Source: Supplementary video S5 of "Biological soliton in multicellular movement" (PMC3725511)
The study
The authors grow the cellular slime mould on agar plates with bacteria as food, let the bacteria run out, and film how populations of starving amoebae behave. They compare wild-type cells, non-chemotactic mutants and mutants lacking single genes of the cAMP signalling pathway.

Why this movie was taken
It is one of three movies (S5-S7) of cAMP-signalling null mutants. By the order in the legend this one is the carA null, which lacks the cAMP receptor; the numbers printed in the legend are shifted by one, so the genotype is not completely certain. Single panel, low-magnification time-lapse, apparently on a digital stereomicroscope; no fluorescent marker is mentioned, and the blue tint is not stated to report anything. Filmed at 21 °C after the Klebsiella aerogenes food was exhausted. About 36 h are compressed to 36 s, so about 6 min per frame over 361 frames. No clock or scale bar is visible in the frames supplied.

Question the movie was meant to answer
How does a lawn of starving cells without this gene behave over time, and does any collective structure or movement appear?

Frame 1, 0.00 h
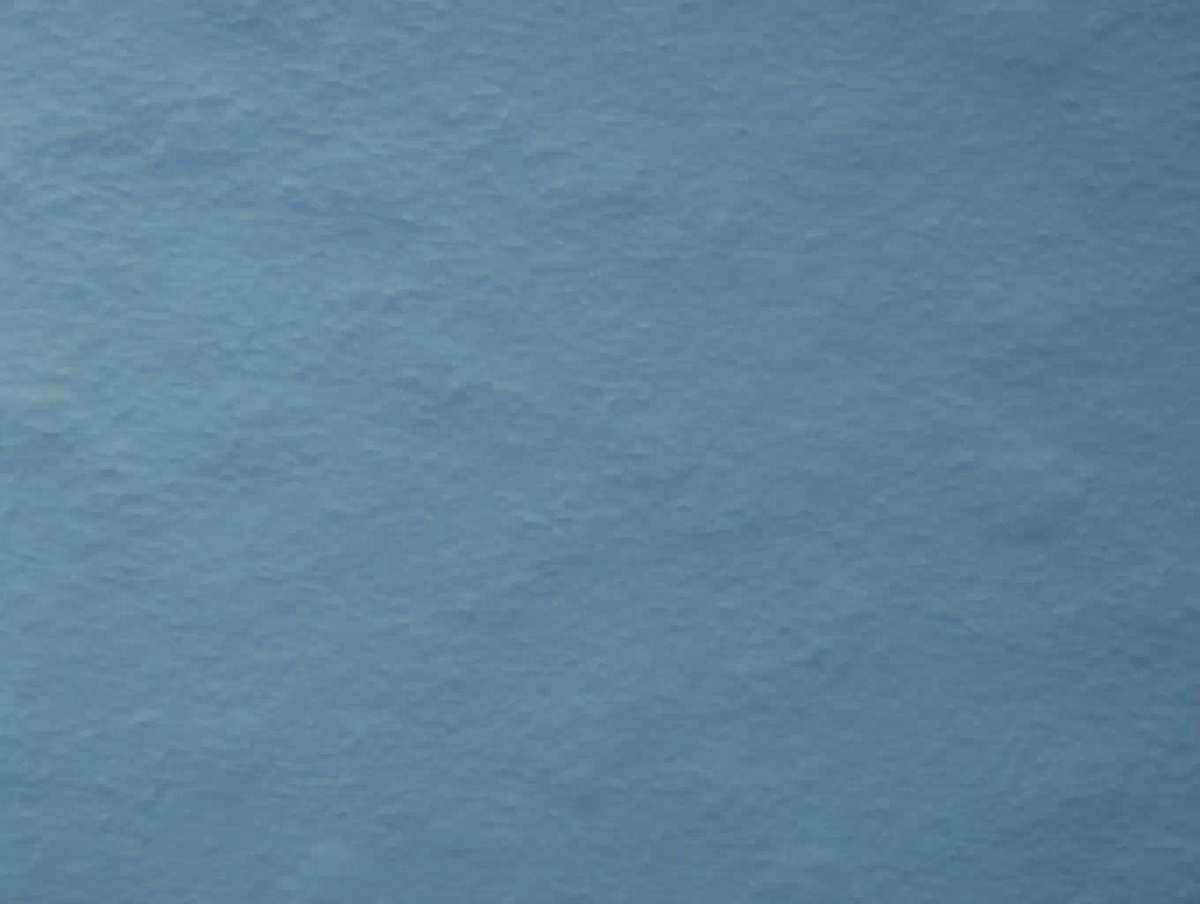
The system is a dense lawn of *Dictyostelium* amoebae on agar that have eaten their bacteria and now face starvation. In wild-type lawns, starving cells turn from solitary feeders into a cooperating population. Adenylyl cyclase (ACA) makes cAMP, which cells secrete in pulses. Neighbours detect it through cAR1, the carA product, then crawl toward the source and release cAMP themselves, while phosphodiesterase clears the signal between pulses. The relayed waves gather cells into streams and mounds, which become slugs and fruiting bodies. cAR1 signalling also drives early developmental genes, including those for adhesion, so a carA null (the probable genotype here) should lose guidance, relay and much of the developmental programme. What remains is random crawling, cell contact, any residual adhesion and responses to other secreted factors. The experiment asks whether these alone can organise the cells.

At this point the population appears unaggregated: the lawn forms a continuous, finely roughened sheet with no streams, mounds or cleared territories. The contrast probably comes from surface relief under oblique light, so the small bumps may be local differences in cell packing or leftover bacterial material; single amoebae are not resolved. One frame cannot show whether the cells are moving, and a wild-type lawn this early could look the same.

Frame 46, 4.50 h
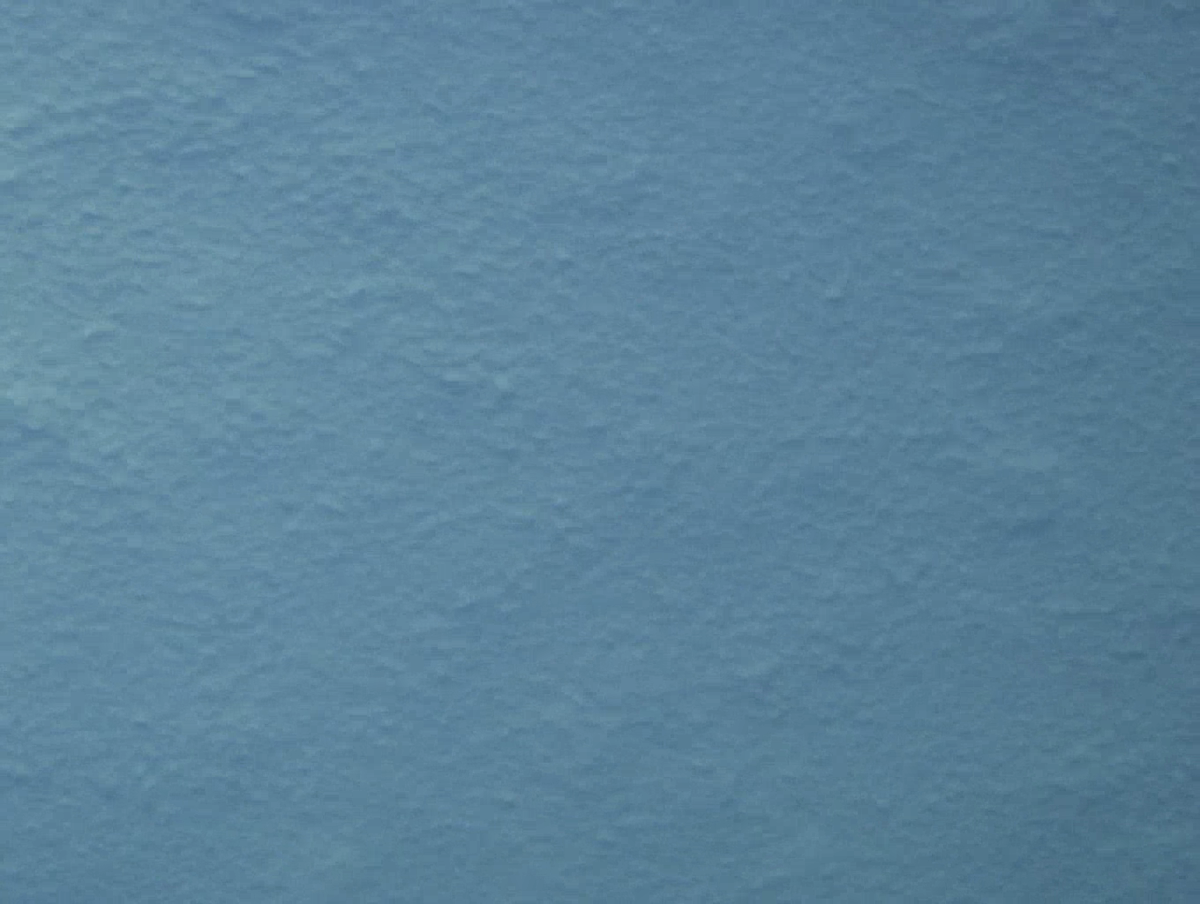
The starving amoebae remain spread as a continuous sheet, whose fine relief sharpens while its broad swells begin to flatten. Over 4.5 h the small bumps come to stand out roughly a quarter more strongly, most clearly on the better-lit side, without growing coarser. The broad undulations keep their places but lose nearly a fifth of their contrast. Most small bumps are replaced within about an hour, which suggests that cells are rearranging locally without travelling together in one direction.

Loss of the last bacteria would explain both trends, by thinning the thicker patches and exposing the cell layer. The wild-type lawn filmed for the same study fits this: its pale mounds also shrink and its fine relief sharpens before aggregation. Amoebae that collide and briefly stick could add to the bumps, and these frames cannot separate the two.

No streams, mounds, cleared territories or travelling bands appear, whereas that wild-type lawn begins to form streams about 3 h into its movie. This already hints at lost cAMP sensing, but does not prove it, because how long each lawn had starved before filming is unknown.

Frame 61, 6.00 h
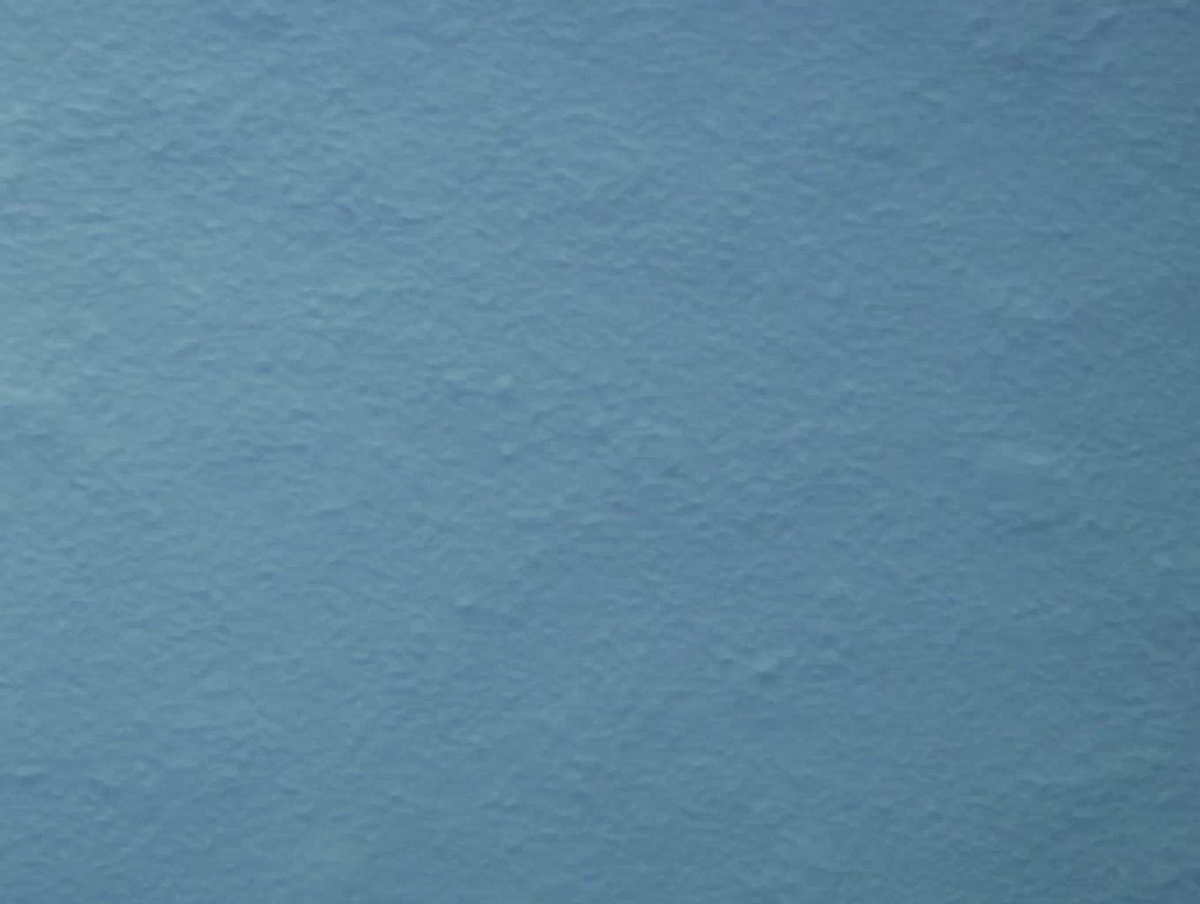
The starving amoebae keep reshuffling within an unbroken sheet, with no net step toward aggregation in this 1.5 h. Most of the finest bumps change from one quarter-hour to the next without a shared direction, and the relief is not clearly coarser than at 4.50 h. In other work, *Dictyostelium* cells crawl several micrometres per minute, fast enough to remake such texture by unguided movement alone.

A few features do stay put: a broad pale patch, a small bump near the centre, and a low curved ridge that looks more like a compact lump by 6.00 h. These fixed spots could be uneven agar, leftover bacteria or heaps where cells linger. None visibly draws in its surroundings, as a cAMP-emitting centre would be expected to, so the sheet still fits a loss of cAMP guidance without proving it.

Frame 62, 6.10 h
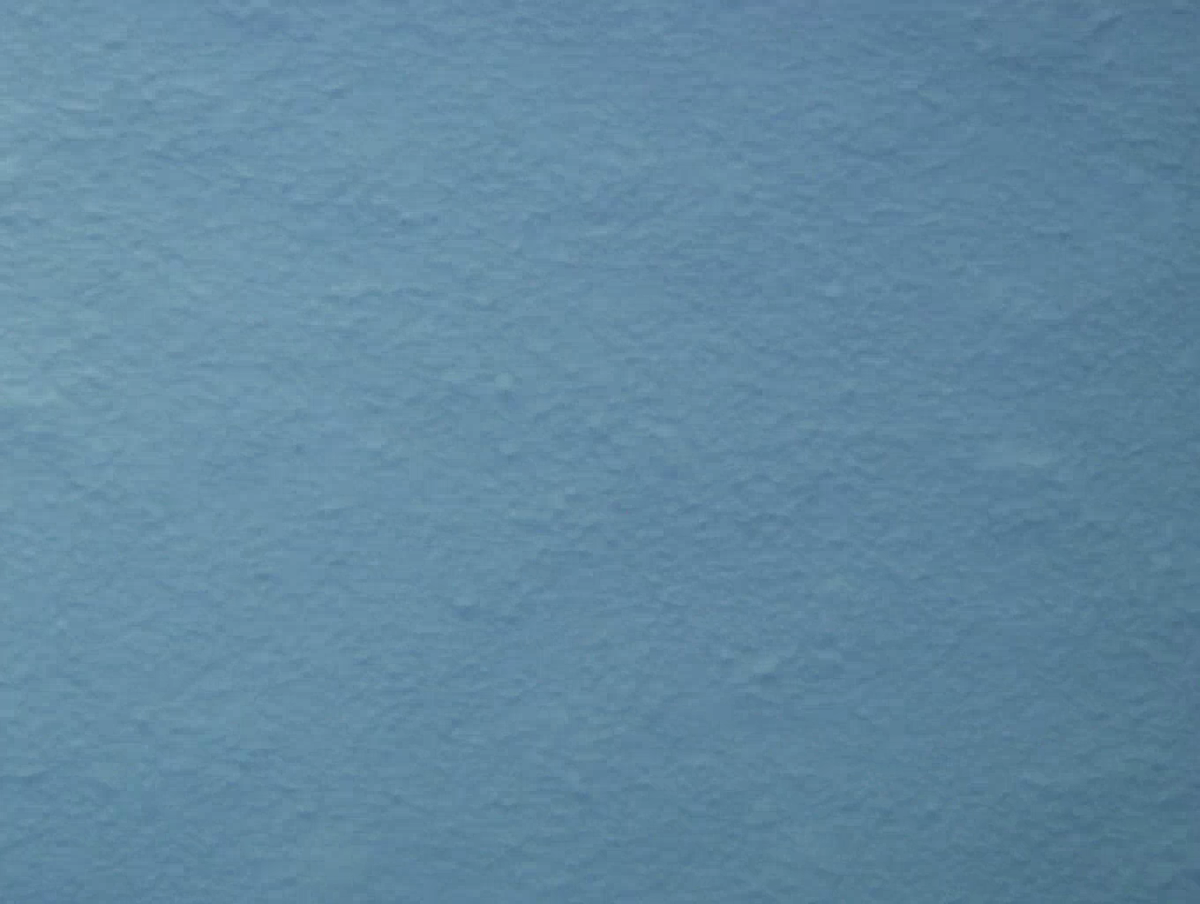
The starving amoebae show no visible collective change over these six minutes. They still form an unbroken sheet, and the small central bump, the broad pale patch and the compact lump stay in place without gathering neighbours. The fine relief keeps nearly the same strength as at 6.00 h while the whole field brightens slightly, so there is no sign that cells have spread out or stopped crawling.

The interval is long enough for individual cells to crawl a few cell lengths, but probably too short for undirected movement to remodel the lawn at this magnification. In wild-type populations, cAMP waves recur roughly every six minutes (PMC10865387), close to the frame spacing, so the lack of a visible wave between two frames is weak evidence against signalling; no regular waves stand out in the similarly filmed wild-type lawn either, just before it streams. Whether streams or mounds ever form will be the more telling test of lost cAMP sensing.

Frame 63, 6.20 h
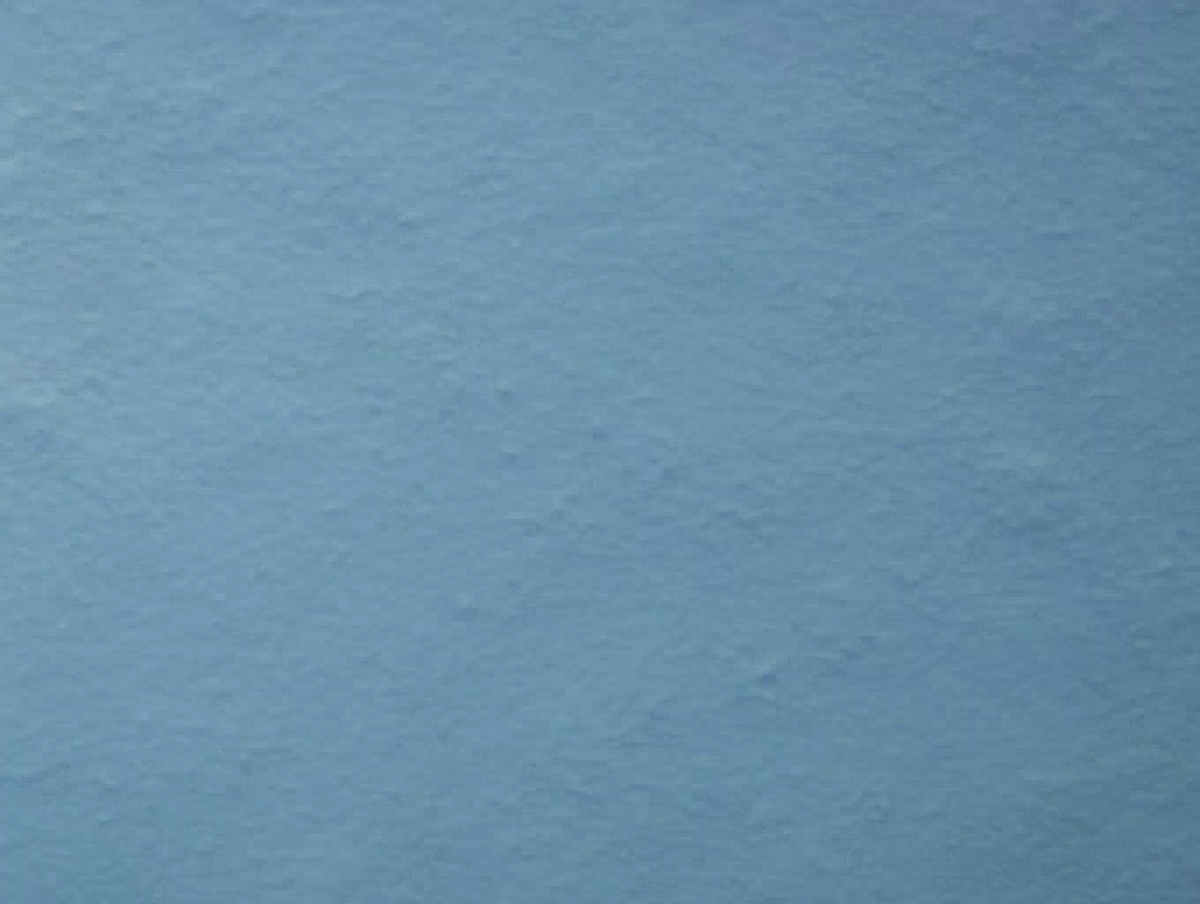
The starving amoebae again show no collective step over these six minutes: the sheet stays unbroken, and no stream, mound or cleared zone has begun. The pale patch and the compact lump hold their places without visibly drawing in neighbours, while the small central bump has become too faint to follow. The relief loses contrast just as extra light brightens the whole lawn, which fills in the shadows that make bumps visible, so the smoother surface says nothing about whether cells have flattened, spread or stopped crawling.

The brightening is a change of illumination rather than a cell response. In wild-type lawns, a cAMP wave changes the shape of responding cells in a travelling band, with neighbouring cells out of phase, rather than across the entire population at once. The absence of such bands fits cells that cannot sense cAMP, but this magnification and frame interval could hide weak ones, so the evidence remains modest.

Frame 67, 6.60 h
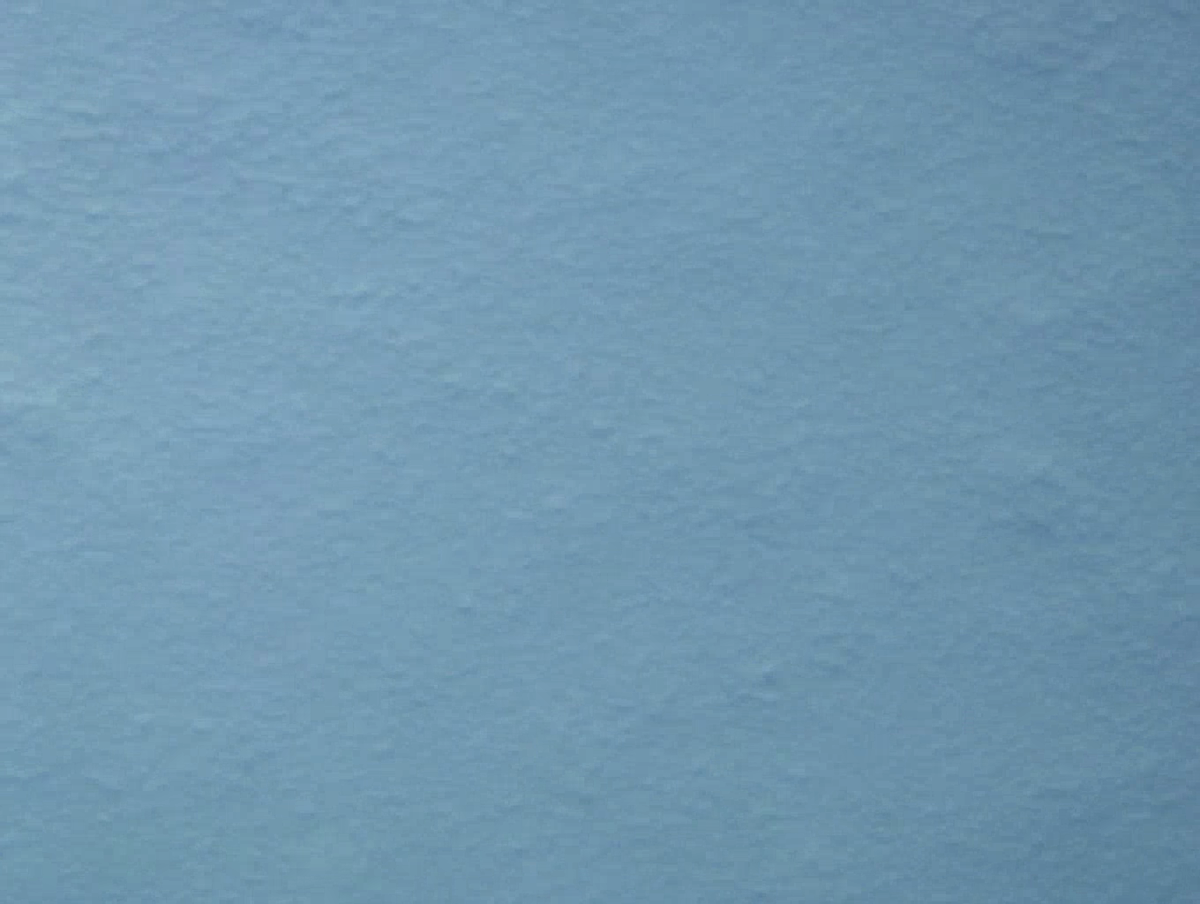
The starving amoebae stay in one unbroken sheet over these 24 minutes, and no part of the population begins to gather. The compact lump keeps its place but neither grows nor acquires a cleared rim or converging streams. It and the pale patch become less distinct as the lighting evens out across the lawn, so their fading cannot be read as cells dispersing.

An active wild-type aggregation centre would probably emit several cAMP pulses in this time, each drawing neighbouring cells a short step inward. Because the pulse period is close to the frame spacing, such waves could look like stationary or slowly drifting bands, but none is distinguishable here either. The lump therefore behaves more like a passive heap or an agar irregularity than a signalling centre. This fits cells without cAMP sensing, though a lawn that has simply not yet begun aggregating would look the same.

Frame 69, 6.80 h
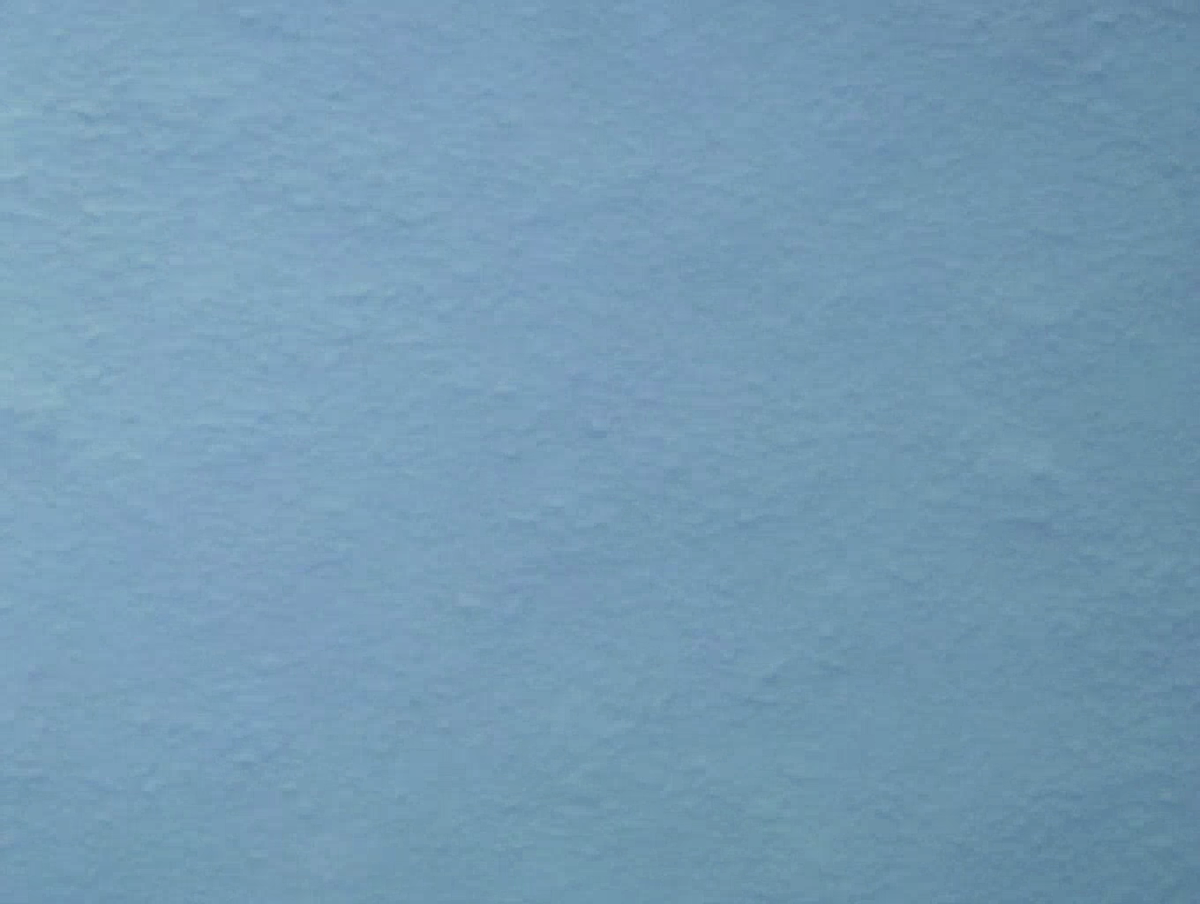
The starving amoebae remain an unbroken, unaggregated sheet over these 12 minutes, with no stream, mound, cleared zone or travelling band. The lump in the lower part of the lawn looks flatter by 6.80 h, but image softening and a slight overall brightening make it unsafe to conclude that its cells have dispersed.

A small bump is distinct again near the centre, close to where I lost it at 6.20 h. If it is the same one, its earlier fading was probably an imaging effect rather than cells leaving a heap. Like the pale patch, which also stays put, it shows no sign of drawing in its surroundings. Such fixed spots could be uneven agar, leftover bacteria, or heaps that persist while individual cells come and go; single cells are not resolved, so these cannot be told apart. The evidence for lost cAMP sensing is no stronger than before.

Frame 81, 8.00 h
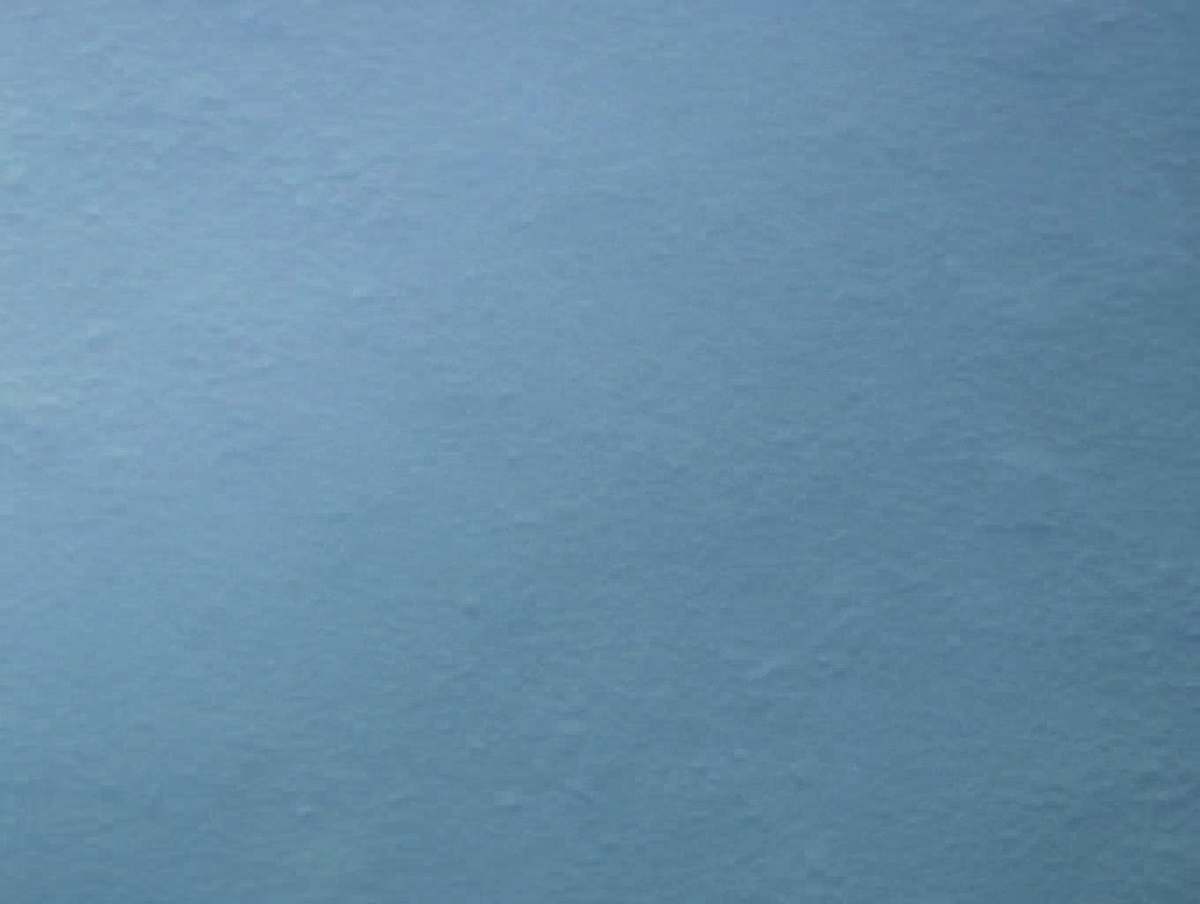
The starving amoebae still have not begun to aggregate: over these 72 minutes they remain one unbroken sheet, with no streams, mounds or cleared territories. This is long enough for roughly a dozen wild-type cAMP pulses, which would normally have drawn cells visibly toward a centre once relay was running. By a similar time in its own movie, the wild-type lawn of the same study has gathered into thick streams and mounds. Eight hours without any such step therefore modestly favours a real signalling defect over mere earliness, though the two lawns may not have started starving at the same point.

The small central bump is no longer distinct, while another small bump just beyond it and the pale patch keep their places without growing. Some heaps may therefore be transient clusters of colliding cells and others fixed features of agar or leftover bacteria, but the light makes this a guess: extra illumination peaks around 7.5 h and weakens the relief.

Its withdrawal darkens the lawn from the dimmer side first. That moving edge leaves no new packing pattern behind, so it is a lighting change rather than a cAMP wave.

